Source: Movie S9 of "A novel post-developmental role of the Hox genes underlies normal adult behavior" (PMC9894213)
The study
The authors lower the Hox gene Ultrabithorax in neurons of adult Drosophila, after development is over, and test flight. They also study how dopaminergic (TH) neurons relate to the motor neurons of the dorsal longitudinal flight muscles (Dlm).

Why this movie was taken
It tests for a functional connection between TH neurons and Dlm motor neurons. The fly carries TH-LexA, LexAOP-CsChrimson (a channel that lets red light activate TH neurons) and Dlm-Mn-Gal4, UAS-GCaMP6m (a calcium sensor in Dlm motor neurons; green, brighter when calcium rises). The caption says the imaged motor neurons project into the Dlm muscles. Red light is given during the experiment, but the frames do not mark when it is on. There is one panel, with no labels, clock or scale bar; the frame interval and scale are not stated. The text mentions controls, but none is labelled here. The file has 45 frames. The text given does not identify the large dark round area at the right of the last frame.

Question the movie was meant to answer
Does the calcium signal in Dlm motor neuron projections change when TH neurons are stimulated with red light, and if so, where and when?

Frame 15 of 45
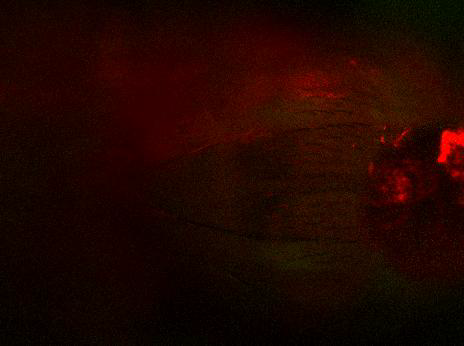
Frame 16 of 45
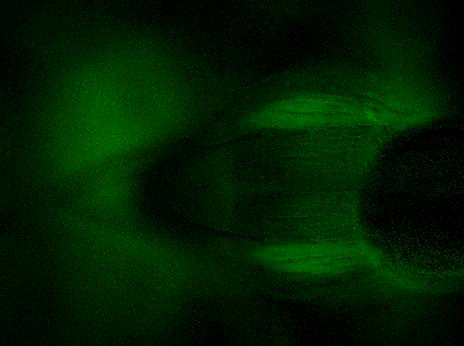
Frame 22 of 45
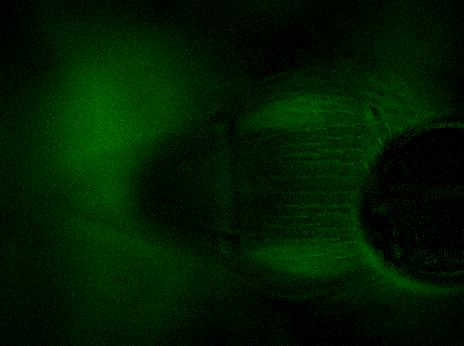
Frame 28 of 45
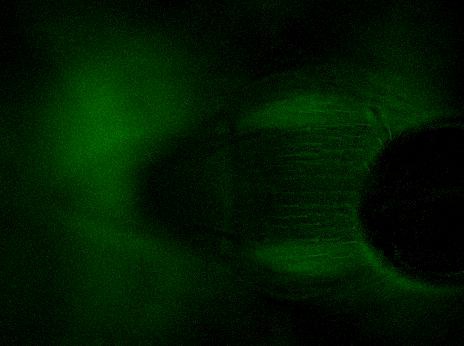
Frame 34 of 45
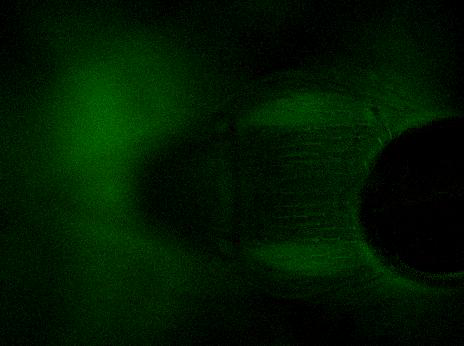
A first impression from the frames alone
One apparent red pulse is followed by a motor neuron signal that never returns to baseline. Seen: the long-wavelength signal is present only in frame 15. GCaMP6m in both strips jumps at frame 16, falls to about three quarters by frame 22, then sinks slowly and stays far above the frame 14 level to the end. Known: GCaMP6m decays over about a second or less once calcium entry stops, and CsChrimson also closes quickly. Inference: unless the frames are very closely spaced, the signal should not outlast the pulse this way without continued spiking. A brief dopaminergic input may switch the flight motor system into a persistent active state, through slow dopamine signalling, recurrent premotor circuits or sensory feedback from moving wings. A lasting focus or posture change is the main rival.

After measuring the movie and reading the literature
Fly flight-muscle glow outlasts a brief red pulse
In one fly, the thorax brightens after a single brief red flash meant to excite dopamine neurons and stays bright to the end of the film, perhaps because the flash starts a flight bout that continues by itself, but unrelated tissue brightens too and the paper already plots this lasting signal.

A fly that starts flying after a puff of air keeps flying after the puff ends, and its flight motor neurons fire slowly throughout (tonic firing in flight). The first reader asked whether a short dopaminergic command does something similar. The decisive tests (receptor block, wing immobilisation, spikes, an inert fluorophore) are absent for this movie, so the cause is untested, and everything here rests on one event in one fly.

The observation stands. Red is visible only in frame 15. The lateral thoracic strips rise from about 13 to 79 at frame 16, fall to 57 by frame 22 and settle near 49. All 23 frames from 23 to 45 exceed the brightest pre-light frame. With the 0-44 s axis of Fig. 5K, frames are probably about one second apart, so sensor decay is a poor explanation.

It is less specific than described. Midline thorax rises tenfold, and out-of-focus posterior tissue, probably abdomen, 25-fold with hardly any decay. Frames 9-10 brighten without red light. The putative glue disc fades along with the strips (r = 0.90). No axon is resolved. A gain change is unlikely, and the disc, as bright in frames 6-8 as in 17-18, argues against a simple lamp change. Focus or posture change remains a strong rival; a fly that begins to fly would also shift.

The leading account, at about 45%, is a flight bout that outlasts its trigger. In S4 and S7 motion around the opsin fly stays 2.7 and 2.1 times its pre-light value after light-off, against 1.3 and 1.16 in controls. S8, direct Dlm activation, is weak: 1.27 times, and falling. So 2 of 3 movies support behavioural persistence clearly. In S3, muscle-calcium bouts without light reach a similar peak-then-slow-fall shape in only 2 of 15 cases; 13 are brief. S3 is a Ubx-RNAi fly, so this is not a clean comparison, but the count weakens the analogy. That the S9 fly flew is inference.

The paper already plots the finding. Fig. 5K peaks at the red bar, falls by about 21 s and stays raised to 44 s while the control stays flat; Figs 3A, 3H and 5E show flapping beyond the light. Fig. S6 adds responder counts and receptor knockdowns but no calcium trace; three of the four dopamine receptors had no significant effect on flight duration. Fig. 5K does not match the movie in detail.

Verdict: observation confirmed; persistent motor state plausible; dopamine-specific latch unproven; already in the source figure. The useful remainder is a caution: whole-field brightening and an unstable baseline make this movie weak evidence for motor-neuron calcium alone.

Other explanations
1. Focus, posture or wing-position change: 35% as main cause, and likely as a contributor. For: whole-field rise including posterior tissue, sharper cuticle, pre-light episodes in frames 1 and 9-10, shared dips. Against: frame 14 registers with frame 18 within 0.5 px laterally; the thorax then decays while the posterior patch does not. Not exclusive: taking off changes posture. Untested: no inert fluorophore.
2. Excitation or exposure changed at frame 16: 10%. For: whole-field rise. Against: unequal folds (4-25x), noise relation unchanged, disc equally bright in frames 6-8.
3. Persistence from lasting dopamine signalling onto Dlm neurons, not simply from a triggered flight bout: 7%. For: receptor knockdown of Damb in Dlm neurons shortens flight and GRASP labels contacts (Fig. 5). Against: knockdown of the three other dopamine receptors had no significant effect on flight duration (Fig. S6B-D), and no receptor block was done during imaging.
4. Ordinary slow sensor or opsin decay: 3%. For: frame interval only inferred. Against: at about 1 s per frame a flat 20-frame plateau is too long for GCaMP6m; CsChrimson closes quickly (established knowledge).

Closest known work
PMC9894213 (source, opened): nearest, and the same experiment. Fig. 5K plots the lasting plateau; Figs 3A, 3H, 5E the post-light flapping. What is left as new is only the remark that the signal persists, plus the movie-level caution about whole-field brightening and an unstable baseline.
PMC10232364 (opened by passages): flight motor neurons fire tonically at about 3-12 Hz in tethered flight; DLM fibre calcium imaged through the dorsal cuticle. It would explain sustained calcium during continuing flight. Differs: no dopamine stimulation, sensor in muscle. It also states that CsChrimson for red-light activation caused few MN spikes followed by silence.
PMC5263198 (review, opened by passages): flight-muscle calcium imaged from above in resting and flying flies, scaling with power. Differs: muscle sensor, no dopamine trigger.
PMC6110513 (opened by passages): dopaminergic neurons modulate the length of air-puff flight bouts. Differs: no Dlm calcium after a dopamine pulse.
PMC6011419, PMC9206711, PMC3459902: search abstracts only.

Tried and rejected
Corrected after the check: my first version said S4, S7 and S8 all show persistence; a fly-region measure leaves 2 of 3 clear and S8 weak. It also rested on 3 hand-picked S3 bouts; counting all gives 2 of 15 sustained. The earlier onset count was 16; the bout definition in a check merges these to 15.
Repeated frames: none exact. Gain or display rescaling: noise-mean relation unchanged. Uniform excitation step: unequal fold map and disc values disagree. Lateral shift: frame 14 within 0.5 px of frame 18, frame 15 about 4 px off, possibly red bleed-through. Matching the movie to Fig. 5K: best block out of 2,494 reaches 0.92-0.95 after the light, but plateau fluctuations do not match, so that value reflects shared decay and selection. Comparing decay times with S3: frame intervals unknown, dropped. Motion during red light in S4/S7/S8 is confounded by camera exposure, so only post-light values and controls are used.

